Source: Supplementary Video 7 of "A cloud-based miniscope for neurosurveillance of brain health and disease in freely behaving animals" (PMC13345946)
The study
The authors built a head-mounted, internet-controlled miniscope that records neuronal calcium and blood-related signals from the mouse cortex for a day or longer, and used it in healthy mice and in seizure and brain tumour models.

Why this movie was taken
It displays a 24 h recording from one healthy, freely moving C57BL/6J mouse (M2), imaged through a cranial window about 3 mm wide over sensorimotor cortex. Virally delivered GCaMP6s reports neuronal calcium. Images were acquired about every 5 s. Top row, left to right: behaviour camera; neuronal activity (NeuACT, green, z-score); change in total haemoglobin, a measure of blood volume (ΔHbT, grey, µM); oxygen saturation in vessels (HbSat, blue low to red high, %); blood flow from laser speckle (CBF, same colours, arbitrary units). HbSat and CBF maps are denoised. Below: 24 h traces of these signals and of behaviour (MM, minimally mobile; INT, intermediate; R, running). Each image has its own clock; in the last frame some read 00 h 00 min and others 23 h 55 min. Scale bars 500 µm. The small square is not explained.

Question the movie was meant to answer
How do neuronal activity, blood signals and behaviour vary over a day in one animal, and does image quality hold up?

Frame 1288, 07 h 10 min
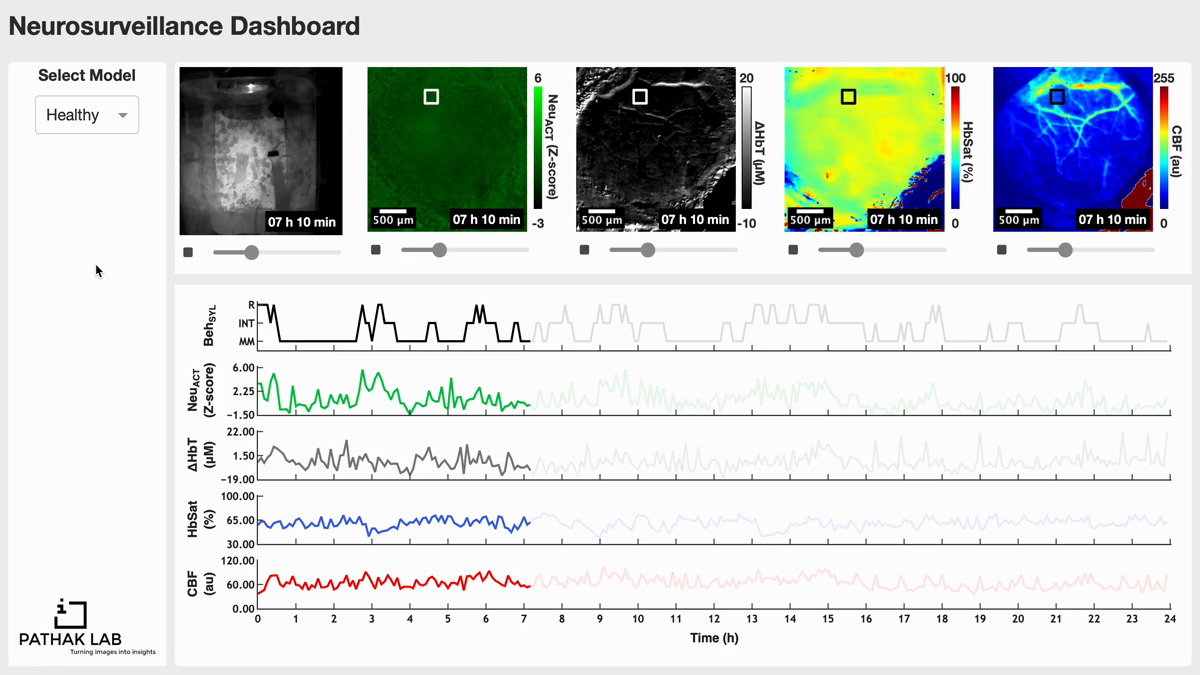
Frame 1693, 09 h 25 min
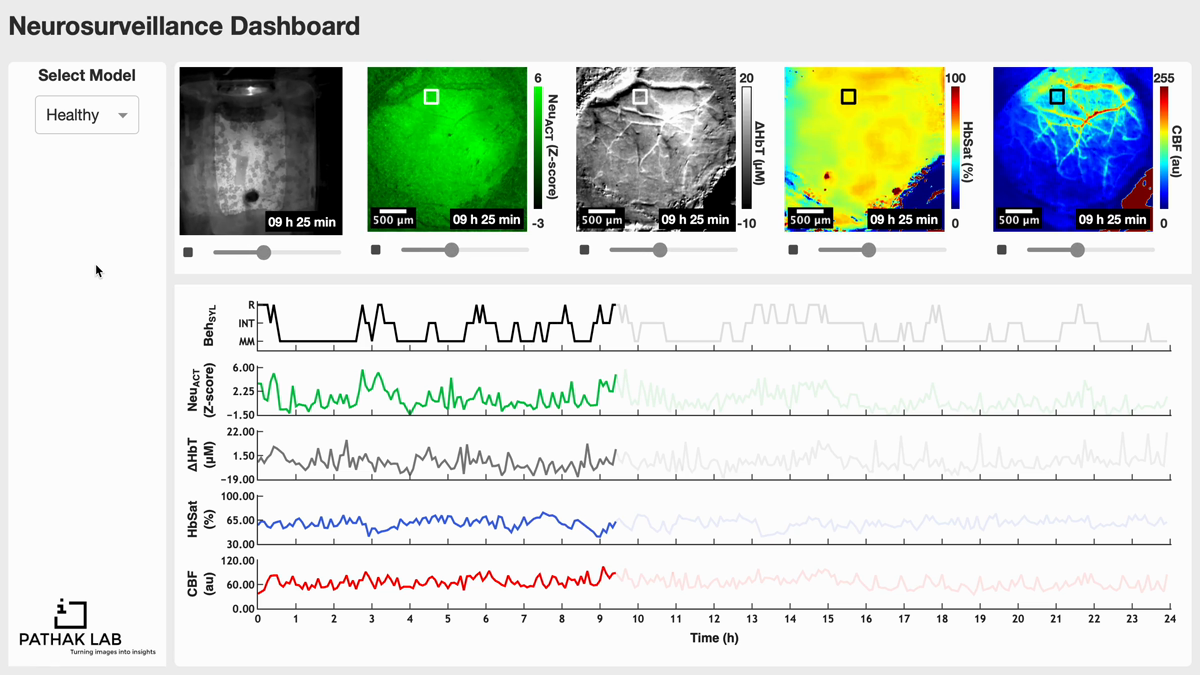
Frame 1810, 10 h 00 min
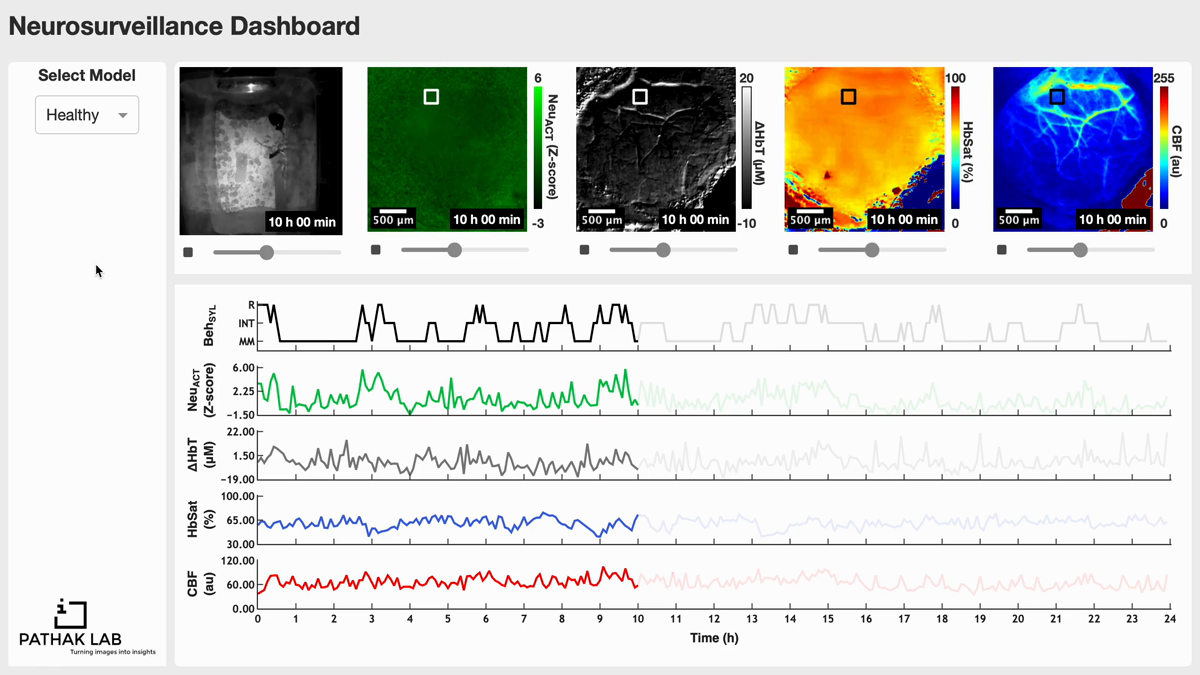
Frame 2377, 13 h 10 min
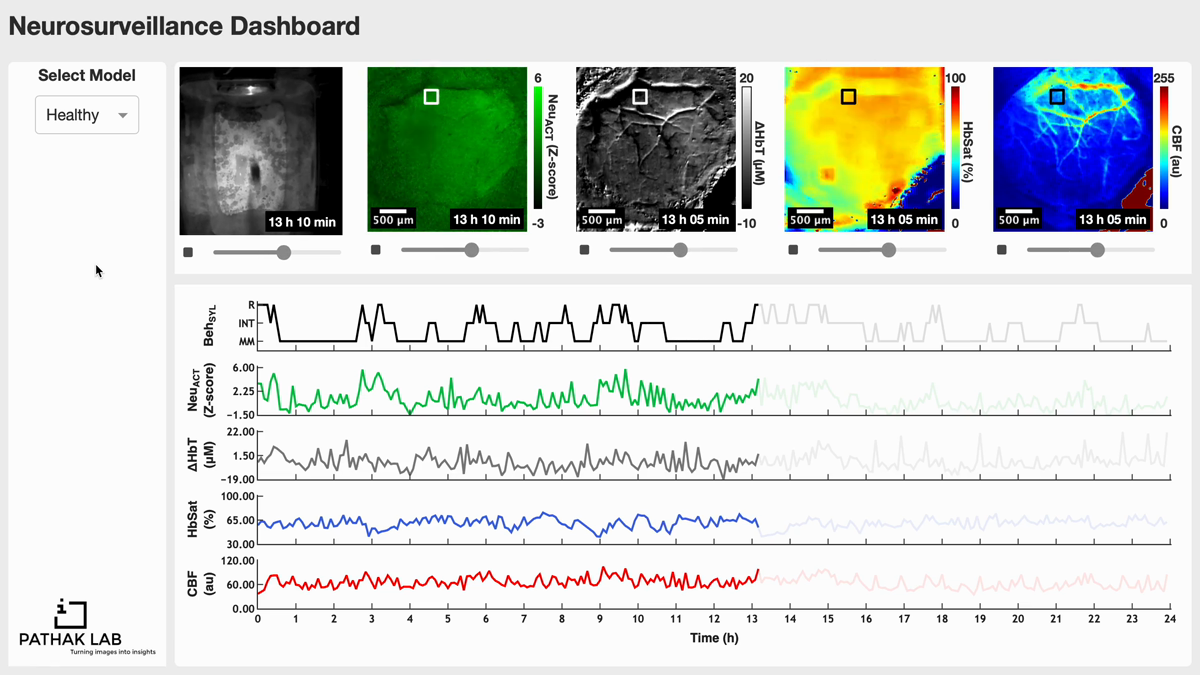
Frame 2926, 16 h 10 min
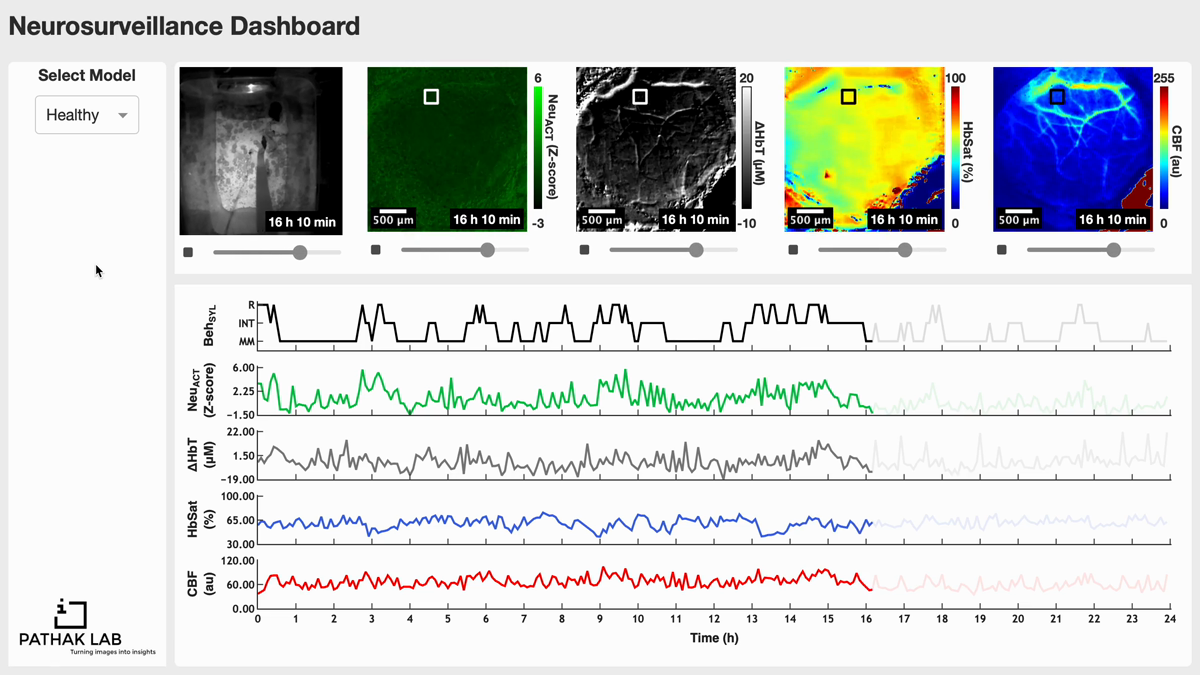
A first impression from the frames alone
The movie appears to carry its own light-dark cycle, with a dark phase of about 12 h covering the mouse's most active stretch. Seen: the behaviour image shows a brighter cage, with upper structures clearly lit, up to about 6 h 15 min. It is darker from about 6 h 55 min to 18 h 25 min and brighter again from about 19 h. Inference: room lights went off and came back on about 12 h later. Established: mice are nocturnal, which fits the active stretch between 8 and 16 h. The background gives no light schedule. If this reading holds, activity, calcium, flow and the tall late surges can be assigned to light or dark phase. The mouse also goes mostly quiet from about 16 h, some 3 h before the apparent lights-on.

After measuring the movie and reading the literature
Cage lights go off for twelve hours
The cage camera shows the room lights going off about 6.5 hours into the recording and coming back on about 12 hours later; the mouse's longest active stretch falls in that dark period, and the paper's own figure already marks this light–dark cycle.

What cannot be claimed comes first. On this day the mouse was more active in the dark (0.575 of the time against 0.368), but shifting its bouts around the clock gives a difference as large 18% of the time. The same mouse's seizure day gives 0.70 against 0.33, p = 0.02, yet seizures disturb that day and printed labels overlap the trace. Four other mice were not tested for activity. No light log is published.

What is firm is the lighting. A cage wall away from the animal sits at 92.5 grey levels, drops by 19.8 within one sampled interval, holds at 69.9, and rises by 19.8. The burned-in clock reads 06 h 25 then 06 h 30 across the drop, and 18 h 35 then 18 h 40 across the rise, so darkness lasted about 12 h. The dimming is uneven: bedding keeps 95% of its brightness, walls 75-78%, the background 4%, and the cable turns from brighter to darker than the bedding. A camera gain change cannot do that. Room lights going off under a lamp that stays on can; that this lamp is infrared is inferred from the NoIR camera. Both day-long cage recordings of M2 show the two steps, and all five mice of Video 3 have darker cages in hour 12 than in hours 1 and 24.

Within the dark lies the mouse's longest active stretch, 12.5 to 16 h (0.90 active), followed by a quieter 2.5 h (0.32) with one running bout. This agrees with known nocturnal activity (PMC10292717) and a late-night rise in sleep (PMC13296934), though sleep was not scored here. Not every signal follows: blood volume and saturation are slightly lower in the dark, and tall blood-volume surges number 7 in dark and 10 in light, so the late surges belong to neither phase.

The paper already plots the cycle. Fig. 1's legend says gray and black axis labels mark light and dark, and Fig. 4 uses the same colours. The pixels add two small points: the black labels, 8 to 19, run about 0.5-1 h late, possibly by convention, and a brighter light was on from about 03 h 05 to 03 h 50, after running had begun. I found no by-phase analysis in the passages and figures read. The observation is real, correctly read, ordinary and in print.

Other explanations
1) Camera auto-exposure or gain, under 1%: it would scale all regions alike; they change by 5% to 96%. 2) Failure or switching of the camera's own lamp, about 1%: the bedding stays lit and the near-12-h interval recurs on another day. The metal highlight is saturated at 255 in both states, so it shows only that some lamp stays on. 3) A person using a room lamp: unlikely for the 12-h steps, but plausible for the brighter interval at 3 h (inference, untested). 4) Chance alignment of rest–activity bouts with the dark period: NOT excluded on this day (p = 0.18). 5) Room light leaking into the brain images: in Video 6, steps at the two light changes are within 1 sd of random times for green, red and flow, and -1.6 sd (off) and -0.4 sd (on) for fluorescence. A leak would go down at off and up at on; only the first is seen, weakly. Video 6's animal is only called 'representative', so this is not a full test.

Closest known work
PMC13345946 (opened): same recording, cycle already marked; what is left is the times to within 5 min, the label offset and the 45-min brighter interval. PMC10292717 (opened, passages): nearest independent result; C57BL/6J in home cages under 12:12, nocturnal activity peak, about 250 m in dark and 80 m in light per day; same pattern, no brain imaging, many days. PMC13296934 (opened, passages): 14-day EEG in C57BL/6J with a late-dark NREM rise; resembles the quiet stretch after 16 h, but sleep was not scored here. PMC11779816, PMC12543416, PMC10834510 (not opened, search results only): home-cage activity or video monitoring.

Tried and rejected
Auto-exposure: rejected by region ratios. Light leak: no matched pair of steps in Video 6, not a full test. Immediate brain response to the light change: HbSat falls after both lights-off (62 to 52) and lights-on (63 to 58), so no consistent sign. Assigning the tall ΔHbT surges to one phase: 7 of 17 in dark, 10 of 17 in light; the tall late ones lie on both sides (16.3, 16.9, 17.6 h dark; 19.0, 21.7, 22.7, 23.4 h light). Dark-phase activity as a proven effect on this day: not significant (p = 0.18).

